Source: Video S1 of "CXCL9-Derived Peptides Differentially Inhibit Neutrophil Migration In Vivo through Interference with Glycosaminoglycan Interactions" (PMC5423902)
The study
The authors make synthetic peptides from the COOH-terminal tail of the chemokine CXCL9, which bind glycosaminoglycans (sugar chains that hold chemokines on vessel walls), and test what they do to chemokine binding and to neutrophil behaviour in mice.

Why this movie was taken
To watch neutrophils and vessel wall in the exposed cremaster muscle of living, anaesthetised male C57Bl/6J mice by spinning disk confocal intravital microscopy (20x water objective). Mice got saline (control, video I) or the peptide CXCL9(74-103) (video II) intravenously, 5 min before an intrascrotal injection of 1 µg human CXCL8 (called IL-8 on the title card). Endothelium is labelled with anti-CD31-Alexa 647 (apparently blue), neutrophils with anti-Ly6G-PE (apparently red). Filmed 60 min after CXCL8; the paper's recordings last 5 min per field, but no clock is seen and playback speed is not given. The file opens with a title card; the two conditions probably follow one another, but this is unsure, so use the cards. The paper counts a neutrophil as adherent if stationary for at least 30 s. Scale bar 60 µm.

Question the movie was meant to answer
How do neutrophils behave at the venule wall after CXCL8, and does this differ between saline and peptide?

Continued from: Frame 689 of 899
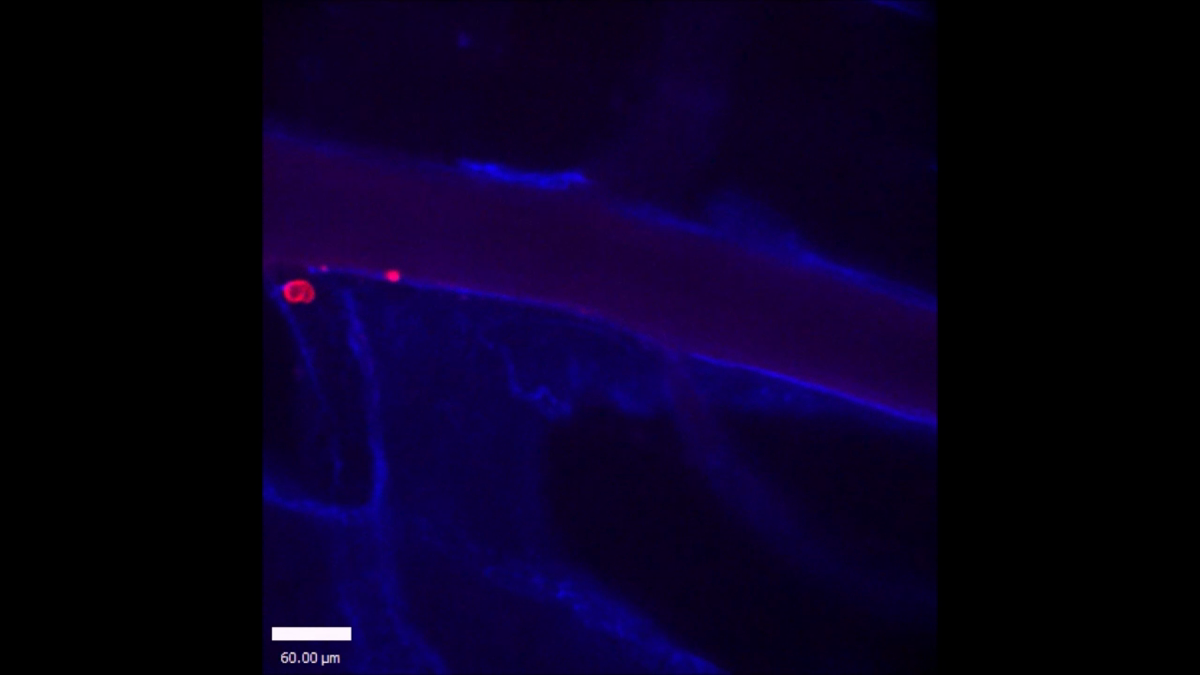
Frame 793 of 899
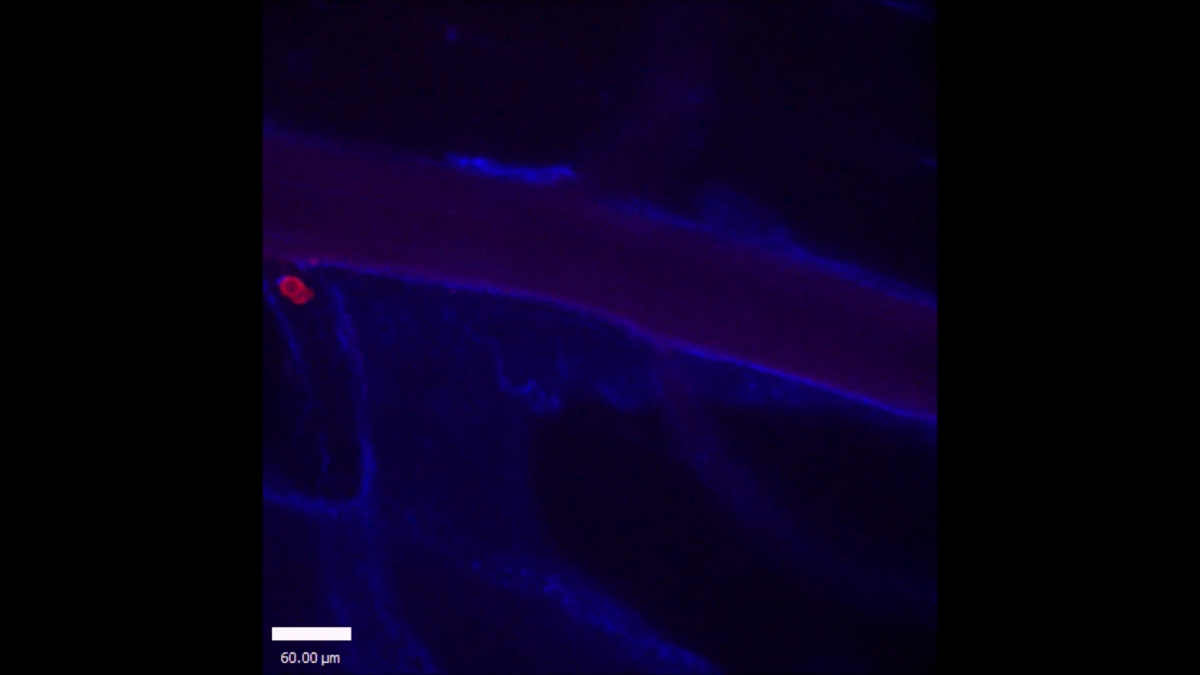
The peptide-treated endothelium nearly stops a small Ly6G-labelled body but does not hold it. The compact body's steps shorten from about 40 to 20, 10 and finally 2 µm as it reaches the edge of the branch mouth, just past the speck and beside the held body; then it is gone within one image. This braking makes free flow unlikely: it probably gained bonds there that gave way under shear. Later, one faint, out-of-focus neutrophil crosses mid-lumen in steps of about 35 µm and is lost, and the main wall stays bare.

The held body now resolves into two overlapping Ly6G-labelled rims, so two touching neutrophils are likely, although one cell with lobes remains possible. One part swings around the other, and the whole moves about 7 µm further into the branch mouth, again against the direction of passing cells, while the speck stays fixed. In other cremaster venules, adherent neutrophils crawl along the endothelium through the integrin Mac-1 (PMC3603207). Such movement fits crawling by adherent cells more than passive lodging. Some integrin-mediated adhesion therefore probably persists under peptide, but it is confined to this site.

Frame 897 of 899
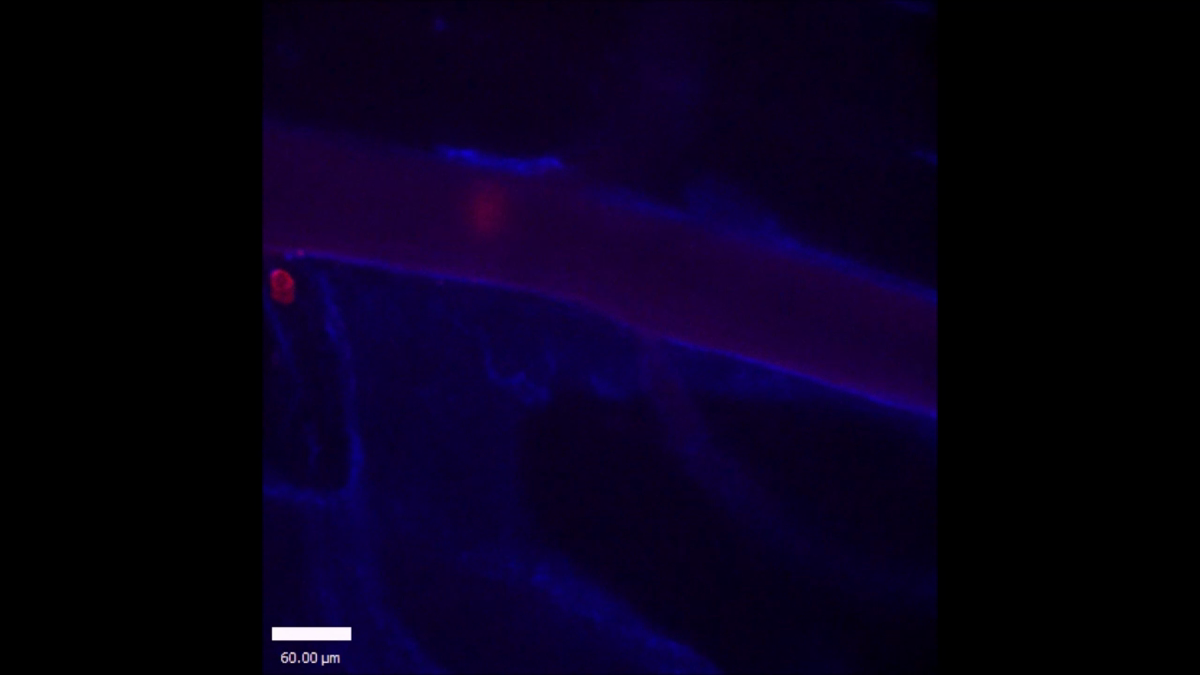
The peptide-treated venule captures none of its last visitors, so its main wall ends bare while the body at the branch mouth stays held. About three Ly6G-labelled neutrophils pass in a loose group, advancing roughly 30–70 µm between images and repeatedly changing places before they leave. A fainter one follows in steps of about 35 µm and is still travelling as the recording ends. Their path across mid-lumen fits loose tethering on the vessel face out of focus; their steps resemble those of cells rolling along the wall and fall well short of the earlier streaks of blood-borne cells.

The held body becomes a single mottled oval and turns more upright, but once tissue shift is allowed for it moves only about 2 µm, so its crawl has almost ended. My two-cell reading is less secure: one spread neutrophil, whose nuclear lobes leave dark patches, could look similar.

Continued traffic without capture, against four held cells in the control, fits peptide limiting CXCL8 display and integrin activation. Vessel width, flow and single fields prevent these recordings from establishing that.

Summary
Neutrophils sample the venule wall through brief selectin bonds. Chemokine held on endothelial glycosaminoglycans can then activate their β2 integrins and stop them; neither chemokine nor integrins are labelled here. Times are frame numbers, all about 60 min after CXCL8.

In the saline-treated mouse (frames 181–341), an angular neutrophil and an elongated pair held their places on one wall. A third neutrophil came from outside the CD31 outline, slowed from steps of 50 to 8 µm and stopped against the pair (frames 239–257), staying to the end. A second took the same route but rolled on (frames 289–329). Others passed along the main vessel, mostly 20–45 µm between images, without stopping.

In the mouse given CXCL9(74-103) (frames 433–897), neutrophils kept arriving, but the main wall captured none. Most advanced about 20–60 µm between images, and some slowed near the branch mouth. One Ly6G-labelled body, of one or two cells, stayed there, changing shape and creeping. This fits weaker chemokine display with rolling preserved.

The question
The movie answers partly. After CXCL8 and saline, four neutrophils hold at the venule wall, one of them seen to stop, while others roll past (frames 181–341). Under peptide, neutrophils still roll, but the main wall stays bare and only the branch-mouth body holds (frames 433–897). Four held cells against one or two agrees with reduced adhesion.

It does not show why. The peptide venule is wider, about 90 against 60 µm, its flow may differ, and each treatment has one field. At least nine neutrophils passed in 52 control images but only about 13 in 154 under peptide, so fewer may have reached the wall. Without a clock, neither this rate nor the 30 s criterion can be checked. Three of the control's four held cells were already there, so much of the difference arose before filming.

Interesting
Passing neutrophils took similar steps in both mice, about 25–45 µm near the wall. Under peptide, blood-borne bodies smeared into streaks of about 180–350 µm within one image (frames 497, 685), so the wall cells lagged far behind the flow. The peptide may therefore spare selectin-dependent rolling. Confidence is moderate for rolling and low for equal speed, since frame intervals may differ. Timed recordings with tracer beads would decide.

The held cells lie at probable branch mouths in both mice: the control cluster, reached by two neutrophils from outside the main vessel (frames 239–319), and the peptide body (frames 433–897). Gentler flow at junctions might favour arrest even when chemokine display is low. Confidence is moderate for the peptide branch and lower for the control one, whose walls are unclear. Z-stacks and flow mapping would test this.

The peptide body crept about 15 µm against the direction of passing cells, while a speck stayed fixed on the wall for much of that time (frames 433–793). This suggests crawling, which in other cremaster venules uses Mac-1 (PMC3603207), and so some remaining integrin activity. Confidence is moderate; Mac-1 blockade would test it.

Small Ly6G-labelled bodies, about 8 µm across against 20 µm for neutrophils, moved in fits and starts in both mice (frames 295–341, 647–703). They may be neutrophil fragments that still bind endothelium. Confidence is low, since antibody aggregates could look similar; membrane reporter mice and an isotype control could distinguish these.

